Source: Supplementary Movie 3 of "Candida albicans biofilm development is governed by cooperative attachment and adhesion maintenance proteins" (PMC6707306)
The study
The authors film the fungus C. albicans in a flow chamber for about 18 h and use image analysis to measure cell attachment, detachment and biomass in wild type and in strains lacking putative adhesins or regulators.

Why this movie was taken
It shows the knockout strain Δhyr1, which lacks the cell-wall protein Hyr1, a putative adhesin; wild type is in a separate movie. Single panel, dark-field transmitted light, no fluorescent marker: cells look bright on black, and summed brightness is used as biomass. Flow runs right to left (shear 0.8 dynes/cm2). For the first 2 h, medium seeded with 1×10^6 cells/ml recirculates (one image every 2 min); then the medium is cell-free (one image every 15 min), so the time step changes at 2 h. The slide is at 23 °C, the seeded flask at 37 °C. Clock in hours, upper left; red scale bar 50 µm.

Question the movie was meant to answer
How do cells lacking Hyr1 behave on the surface under flow, in attaching, staying, growing and detaching, over about 18 h?

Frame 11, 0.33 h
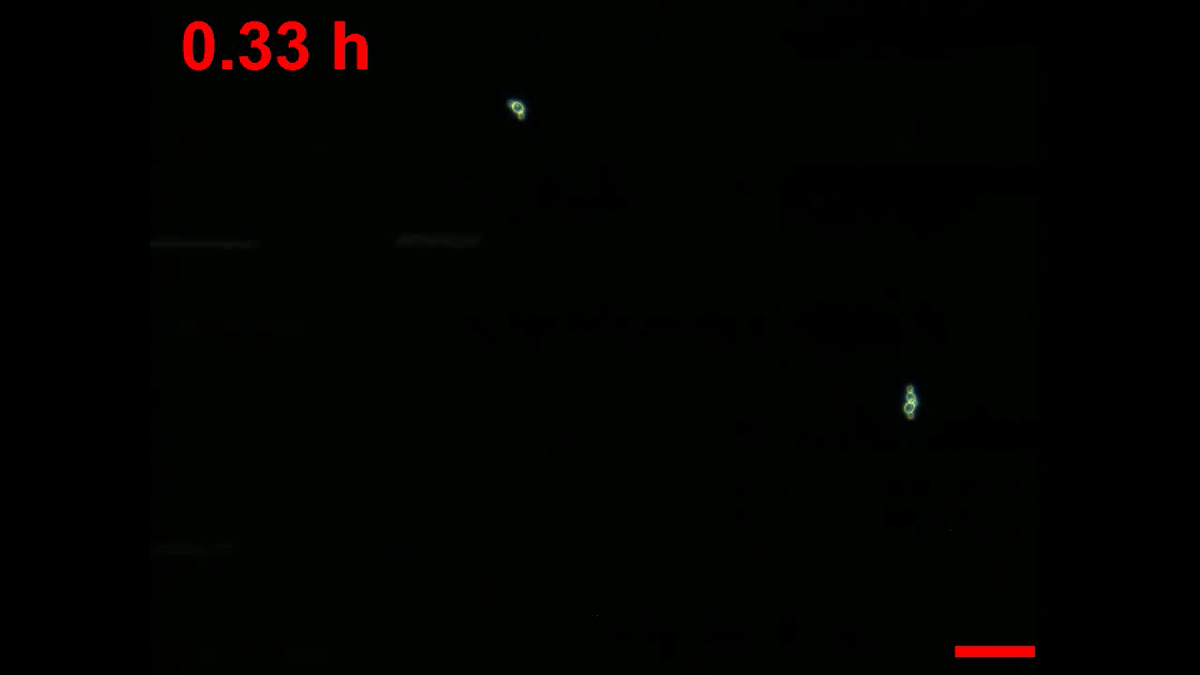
Δhyr1 cells are in the seeding phase: a few have been stopped by the surface while others are still carried past by the flow. Stopping is not yet holding. The first cell to arrest, a budded yeast at 0.30 h, was gone by 0.33 h, so it stayed under 4 min. Two newer objects, a budding cell and a short chain of about three rounded cells, are sharp enough to show bright outlines, so they stayed still during the exposure. Faint streaks parallel to the flow are most likely suspended cells that moved tens of micrometres in that time. Most of the surface is bare, and no long filaments are visible.

C. albicans grows as budding yeast or as filamentous hyphae. In biofilms studied elsewhere, yeast cells bind a surface through wall adhesins, then hyphae extend and entangle into a mat. Hyr1 is a GPI-anchored protein of the hyphal surface [PMC5963808], and its gene belongs to the hyphal programme [PMC3744398], so its loss may matter less at first contact than after filamentation, although warmth in the 37 °C flask could already be inducing hyphal genes.

Flow delivers cells but also pulls on them, so biomass will reflect arrival, growth and loss. After 2 h the supply stops, and gains should then come mainly from growth or recapture of shed cells. One frame cannot show how firmly these cells hold, and judging the mutant needs the wild-type movie.

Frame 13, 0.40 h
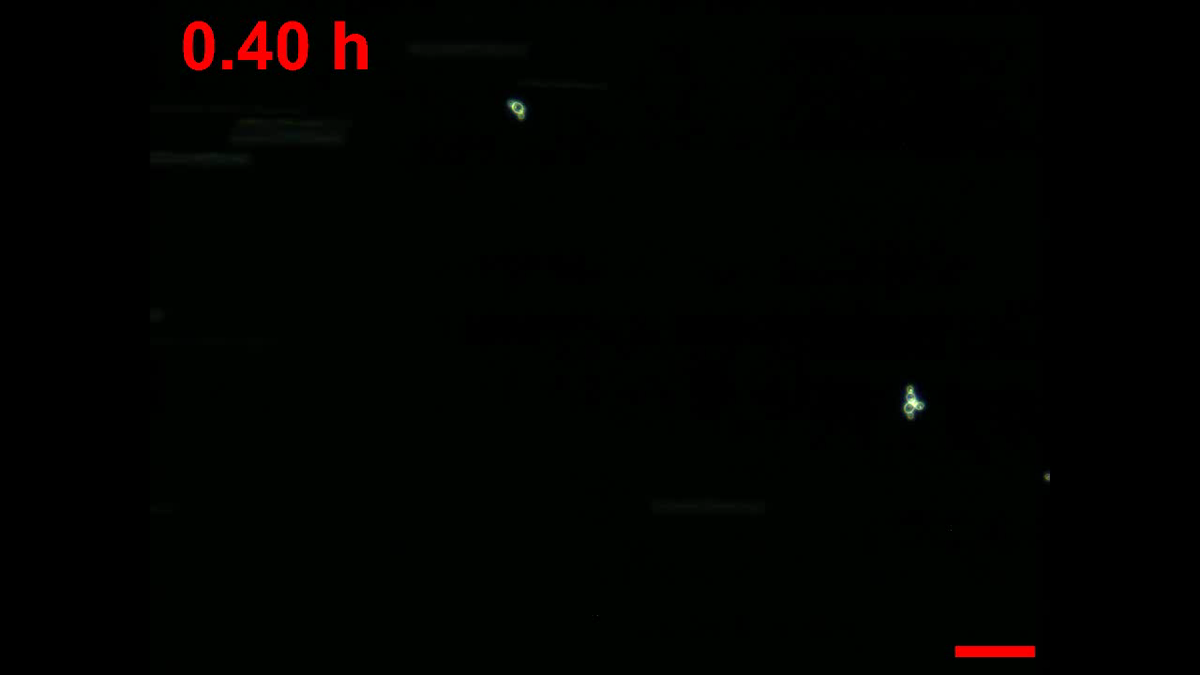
The attached Δhyr1 cells are holding against the flow, and one small group has probably caught another cell. Both attached objects kept their positions for about 4 min while suspended cells streaked past, so losing Hyr1 does not prevent at least short-lived retention at this shear.

The three-cell chain gained a rounded lobe on its upstream side within the last 2 min. A bud normally needs an hour or more to reach that size, so growth is unlikely. A passing cell was probably caught by cells already in place, though a pivoting chain could look similar. Cell-to-cell capture would suggest that other wall adhesins, perhaps Als proteins, still work without Hyr1; this movie cannot identify them.

Another compact, bright object now lies at the upstream edge, probably a newly arrested cell, but one frame cannot show that it will stay. The other attached object kept its shape, and no hyphae are visible, so any gain so far comes from arrivals.

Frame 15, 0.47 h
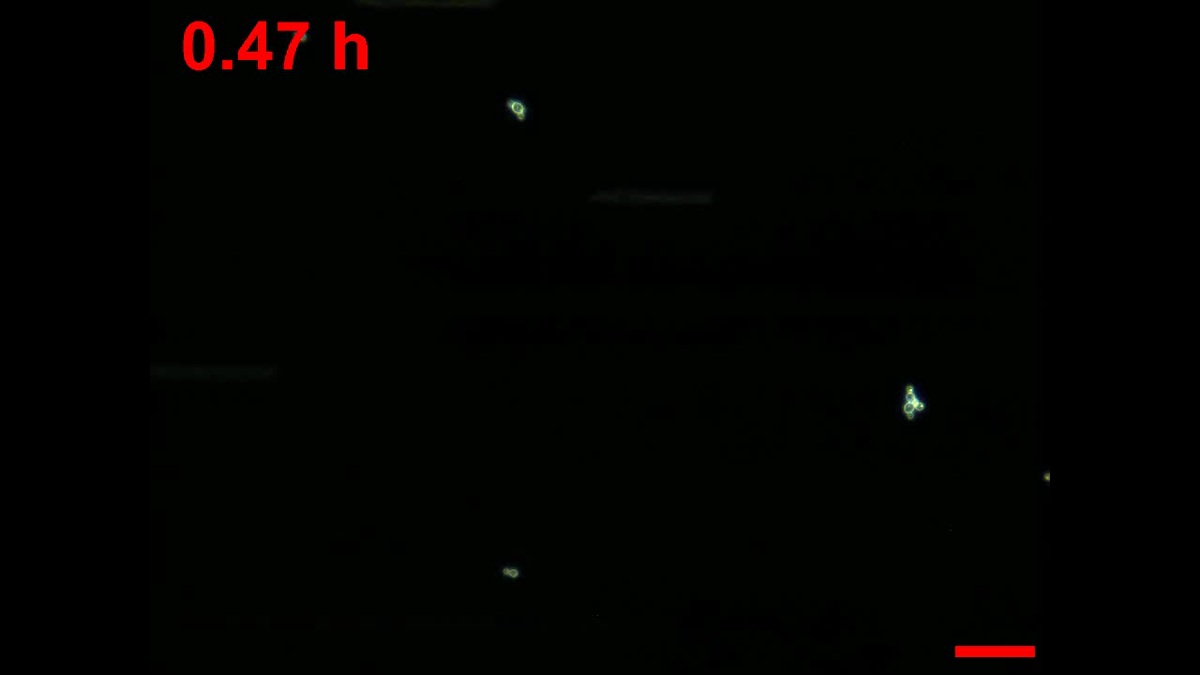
The surface is still recruiting Δhyr1 cells slowly, and those already attached are holding. Within the last 2 min a budding yeast, a larger cell with a smaller lobe on its downstream side, came to rest on bare surface far from the other visible cells. It therefore probably bound the surface directly, unlike the suspected cell-to-cell capture earlier. A bud cannot form that fast, so it must have arrived already budded. It is sharp while suspended cells still streak past, but one frame cannot show whether it will stay.

The cell at the upstream edge has now held for about 4 min, which supports the earlier guess that it had arrested. The cluster also kept its added lobe, favouring a stable contact over a brief collision. No tracked cell was lost, so Hyr1 is not essential for this early retention, probably because other wall proteins or nonspecific forces suffice. No hyphae are visible.

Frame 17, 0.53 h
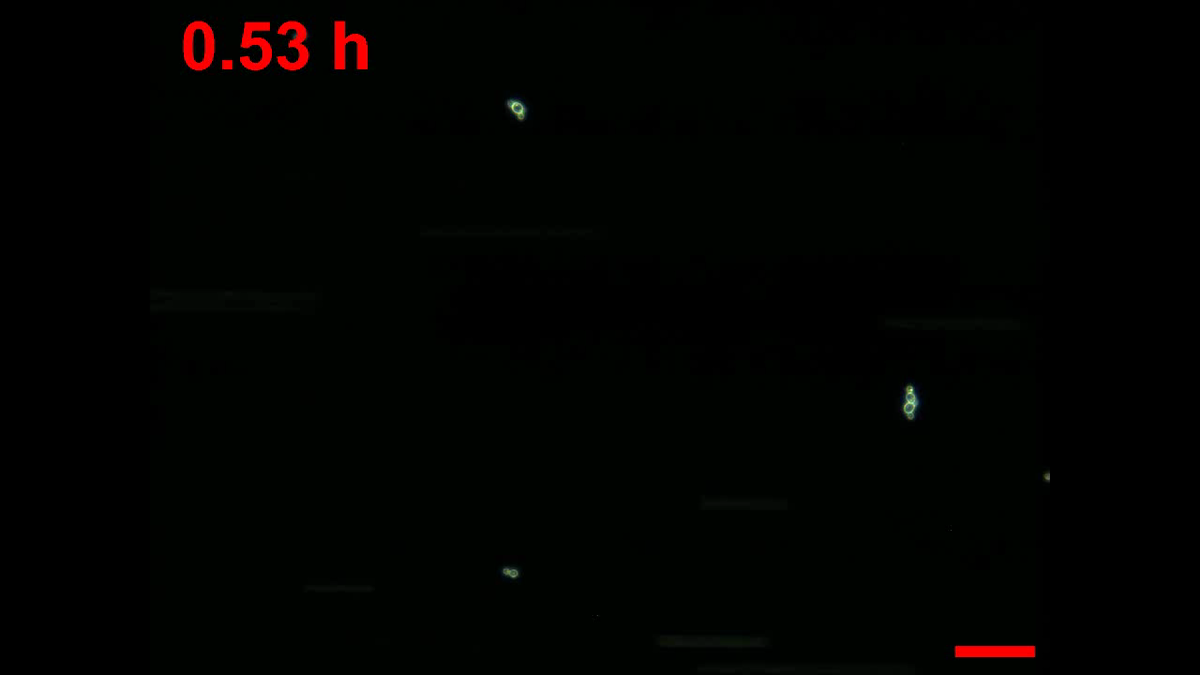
The cluster has probably lost the cell it caught earlier, so capture by attached cells can reverse, as contact with bare surface did at 0.30 h. The upstream lobe stayed for about 6 min, seeming to shift closer to the chain, and was gone within the next 2 min, while the original chain kept its place and outline. A captured cell leaving explains this better than a pivoting chain, although the lobe could have rolled over the chain and be hidden.

I earlier called this contact stable; it now looks reversible. Flow would press a cell on the upstream side against the chain, so it may have been lodged there with few adhesive bonds until it rolled free. One loss cannot be blamed on missing Hyr1, since wild-type cells may shed weakly held neighbours too.

The cells bound to the surface have held better: the budding yeast has now stayed about 4 min and the upstream-edge cell about 8 min. More suspended cells streak past, yet no new one has arrested.

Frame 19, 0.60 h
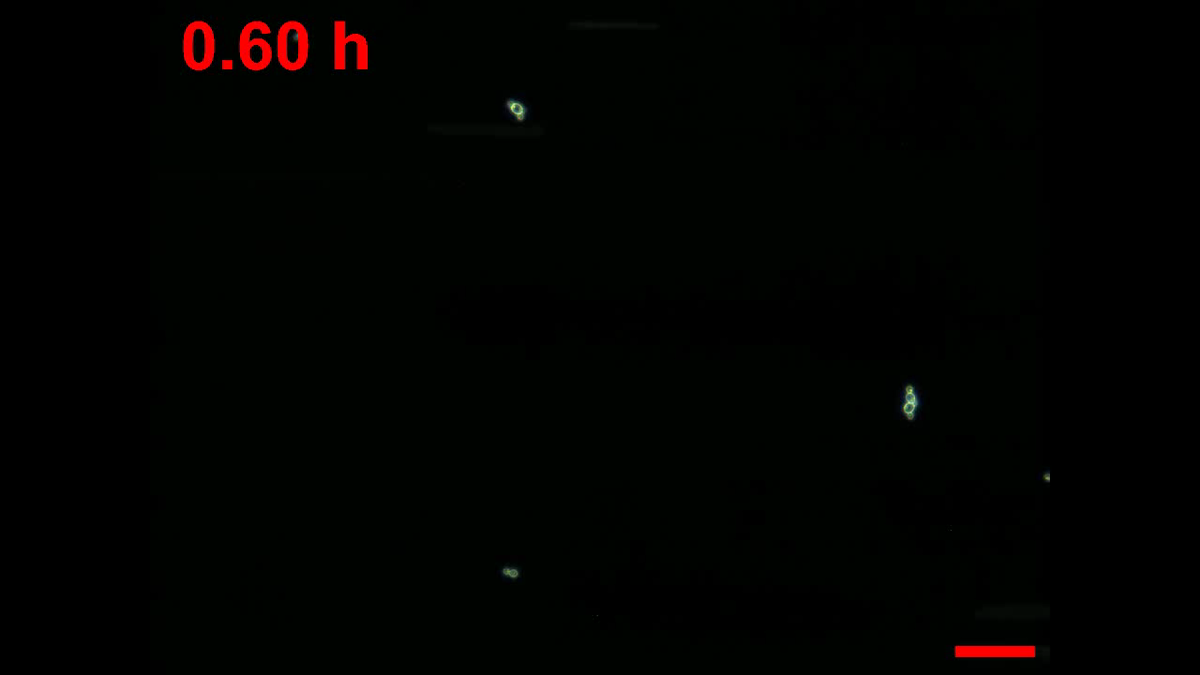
Contact with the surface does not always become lasting attachment in this mutant. Midway through the interval, a budded Δhyr1 yeast stopped on bare surface about 150 µm downstream of the cluster, sharp while suspended cells streaked past. It was gone by 0.60 h, so it stayed under 4 min. It probably formed too few bonds to resist the flow before firmer adhesion could develop. It might be the cell lost from the cluster, but it cannot be traced, and a short stay alone does not implicate missing Hyr1.

The longer-held cells all kept their places: the downstream-facing budding yeast has now lasted about 8 min and the upstream-edge cell about 12. Retention thus seems to differ between cells of the same strain.

The cluster shows four lobes, not three, with smaller ones at both ends, probably buds on two mother cells. Its unchanged outline shows no detectable growth over 4 min, and no hyphae are visible.

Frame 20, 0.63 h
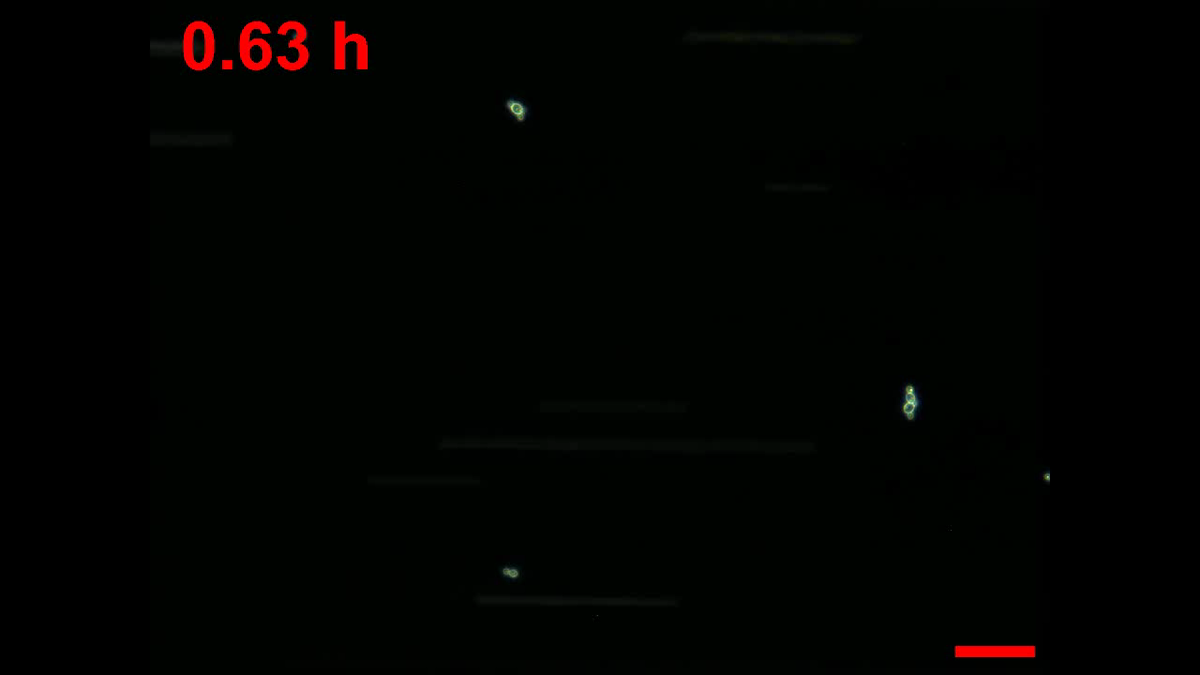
The flow is delivering more Δhyr1 cells at this moment, but none has been added to the surface. About eight suspended cells or small clumps crossed during this exposure, against about three or four in the previous one, so sparse settlement here is not simply a lack of passing cells. The complete streaks range from about 40 to 230 µm. Fluid moves faster farther from a wall, so the short ones probably mark cells close to the surface and the long ones cells higher up, out of reach of wall adhesins; the longest could also be two overlapping tracks. Even a cell near the surface must slow and form bonds before it is swept on. One exposure cannot give a capture rate, and wild type may capture just as rarely.

The attached cells all held: the original budded cell and the cluster for 18 min, the upstream-edge cell for about 14 and the downstream-facing yeast for about 10. None changed shape detectably, and no hyphae are visible.

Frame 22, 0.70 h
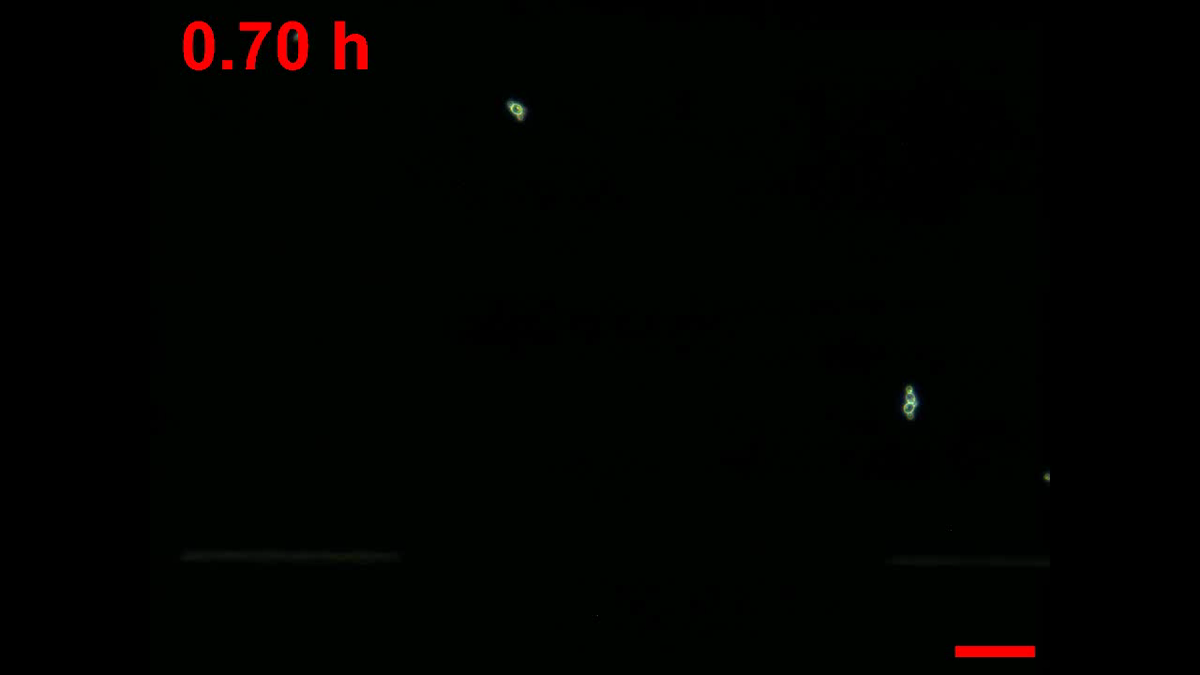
The mutant has lost another surface-bound cell: the downstream-facing budding yeast, which had held for at least 10 min, detached during this 4-min interval. Mother and bud are both gone, leaving bare surface. Its bonds probably never strengthened enough to resist continuous drag, although a collision with a passing cell is an unseen alternative. This weakens my earlier contrast between a loosely caught cell and better-held cells on the surface, since direct attachment can also reverse after many minutes.

The original budded cell and the cluster have now held for 22 min and the upstream-edge cell for about 18 min, with no detectable growth or hyphae. A small bright spot partly hidden by the clock has stayed in one place since 0.43 h, so it is probably another attached cell, held for about 16 min. Since 0.40 h, then, the edge cell and probably this one have stayed, while the cell caught by the cluster and both yeasts that landed in clear view have left, so retention differs between cells. Too few cells are present to attribute this turnover to missing Hyr1.

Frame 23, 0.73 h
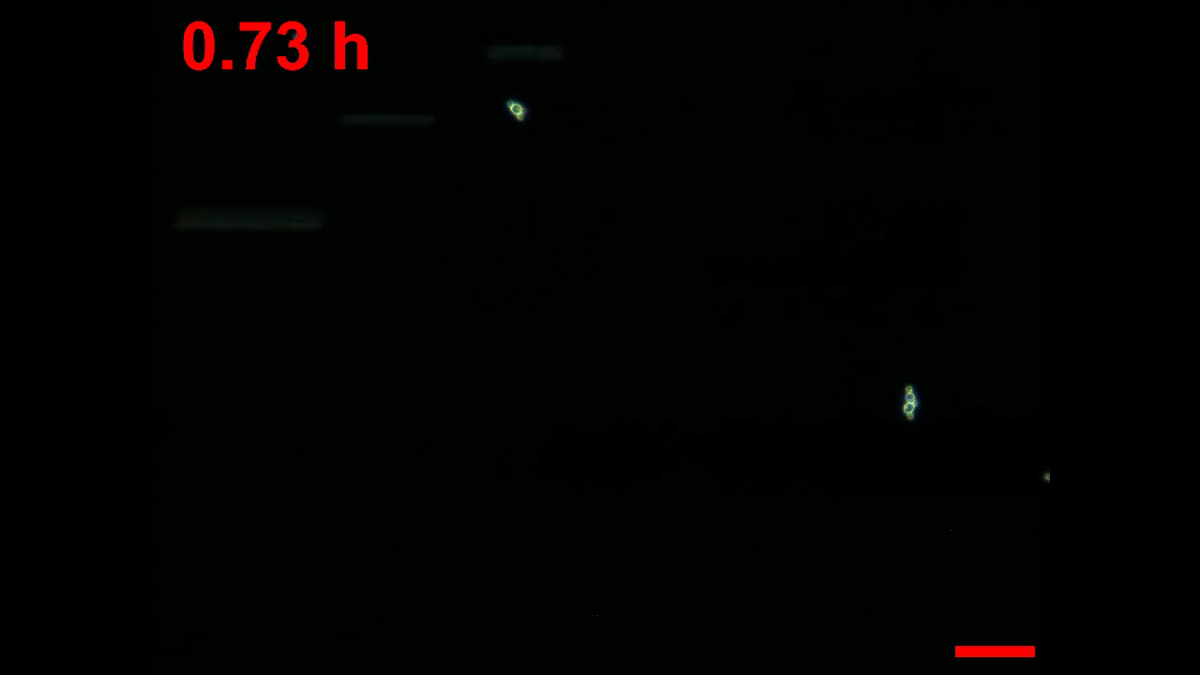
The surface population of Δhyr1 cells did not visibly change over these 2 min: none was clearly gained or lost. The original budded cell and the cluster have now held for 24 min and the upstream-edge cell for about 20. These cells have outlasted the yeast that detached after at least 10 min, so they may have formed more or stronger bonds through proteins other than Hyr1, though three objects are too few to show that holding firms with time. None has detectably grown, and no hyphae are visible.

At least three suspended cells or clumps passed without stopping. Their streaks are only about 45 to 90 µm long, so they moved slowly, but they are also broad and faint, as if out of focus. My earlier reading of short streaks as cells near this surface was therefore too simple, since flow is also slow near the opposite wall. Some slow cells may never come within reach of this surface.

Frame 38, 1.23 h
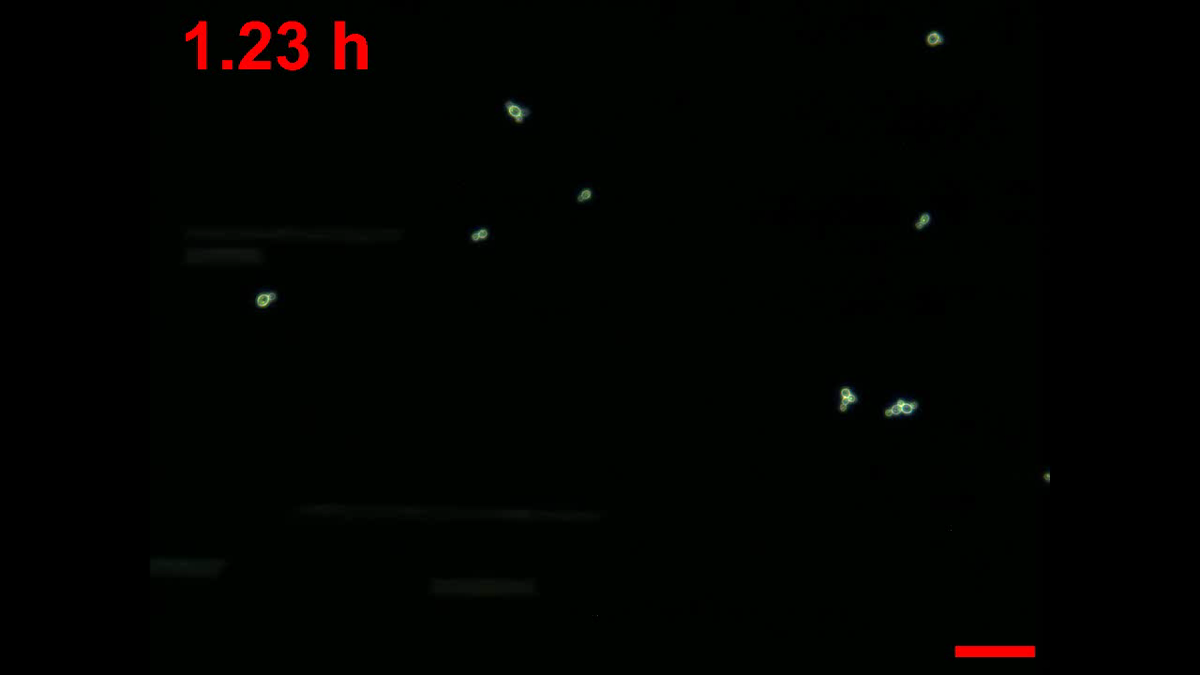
Attachment now outpaces loss, so Δhyr1 cells are accumulating without Hyr1. The surface holds nine cells or small clumps, up from three in clear view; the probable cell behind the clock was gone by 1.10 h. The gain exceeds any plausible growth in 30 min, and most new cells sit apart on bare surface, so they were recruited from the flow. Several arrived already budded or clumped. This revises my earlier picture of frequent loss.

Three objects settled by 0.80 h; a budding yeast and a small cluster downstream of the original chain have since held for about 26 min, but a third clump detached between 0.90 and 0.93 h. A yeast that arrived by 0.83 h also left, by 0.97 h. A bright clump that landed by 0.90 h lost most of its bulk by 1.00 h, apparently leaving a budded yeast at its base. Retention therefore remains selective, probably depending on how many bonds form.

The original chain swung from across the flow to roughly along it between 0.80 and 0.90 h, shifting only micrometres, as if drag turned it about a small anchoring contact. The original budded cell gradually extended a faint upstream lobe over these 30 min. Such a slow rise fits a growing bud or short outgrowth better than a caught cell, so some attached cells are alive and growing. No hyphae are visible.

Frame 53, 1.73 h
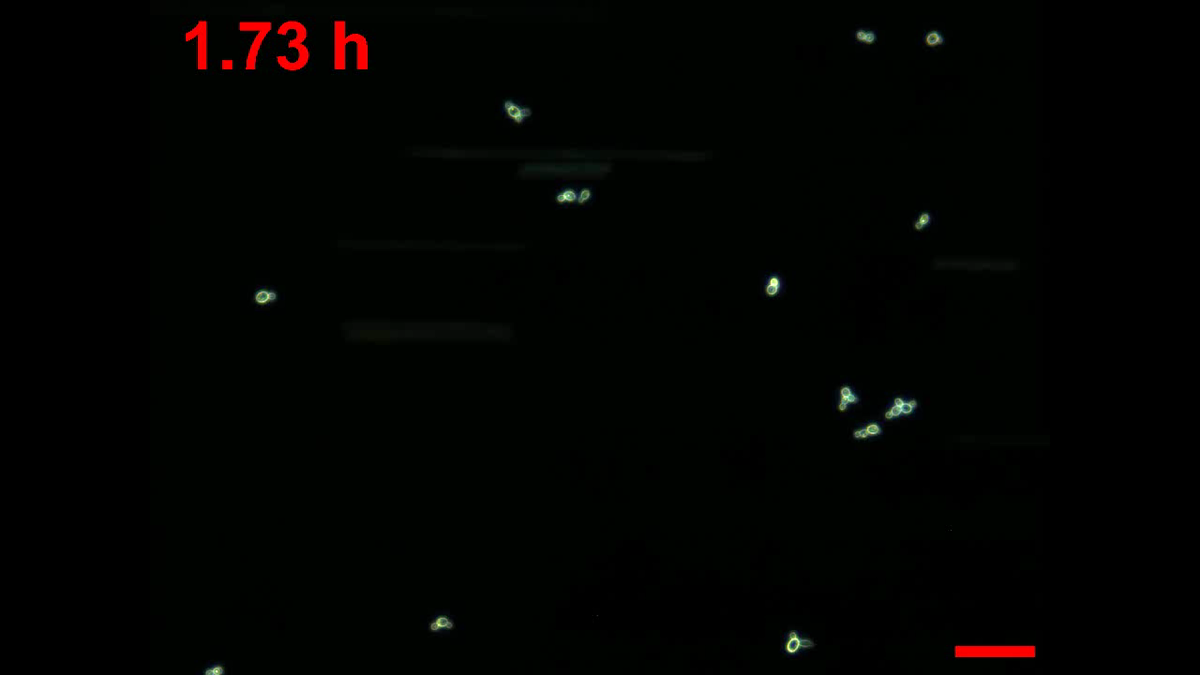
Δhyr1 cells are still building up because new arrivals outnumber losses: attached cells or clumps rose from 9 to 14. Seven recruits remain, many already budded or clumped, so growth on this surface explains little of the gain. Turnover continues, however: two earlier cells left, and two newcomers came and went, one within about 2 min and the other after at least 14 min.

Most recruits landed on bare surface. One settled within about 10 µm downstream of an attached yeast and another beside the two clusters; cells already in place may slow or deflect passing cells, but chance could also explain this.

One recruit near the lower margin arrived by 1.57 h with a tapered projection about 10 µm long. This may be a germ tube induced in the 37 °C flask, though an elongated bud is possible. The side lobe on a long-held yeast has lengthened gradually, and the original chain enlarged a small side bud between its mother cells, so budding, and perhaps filamentation, is under way in attached cells. Both clusters kept their positions, so retention without Hyr1 can last close to an hour or more.

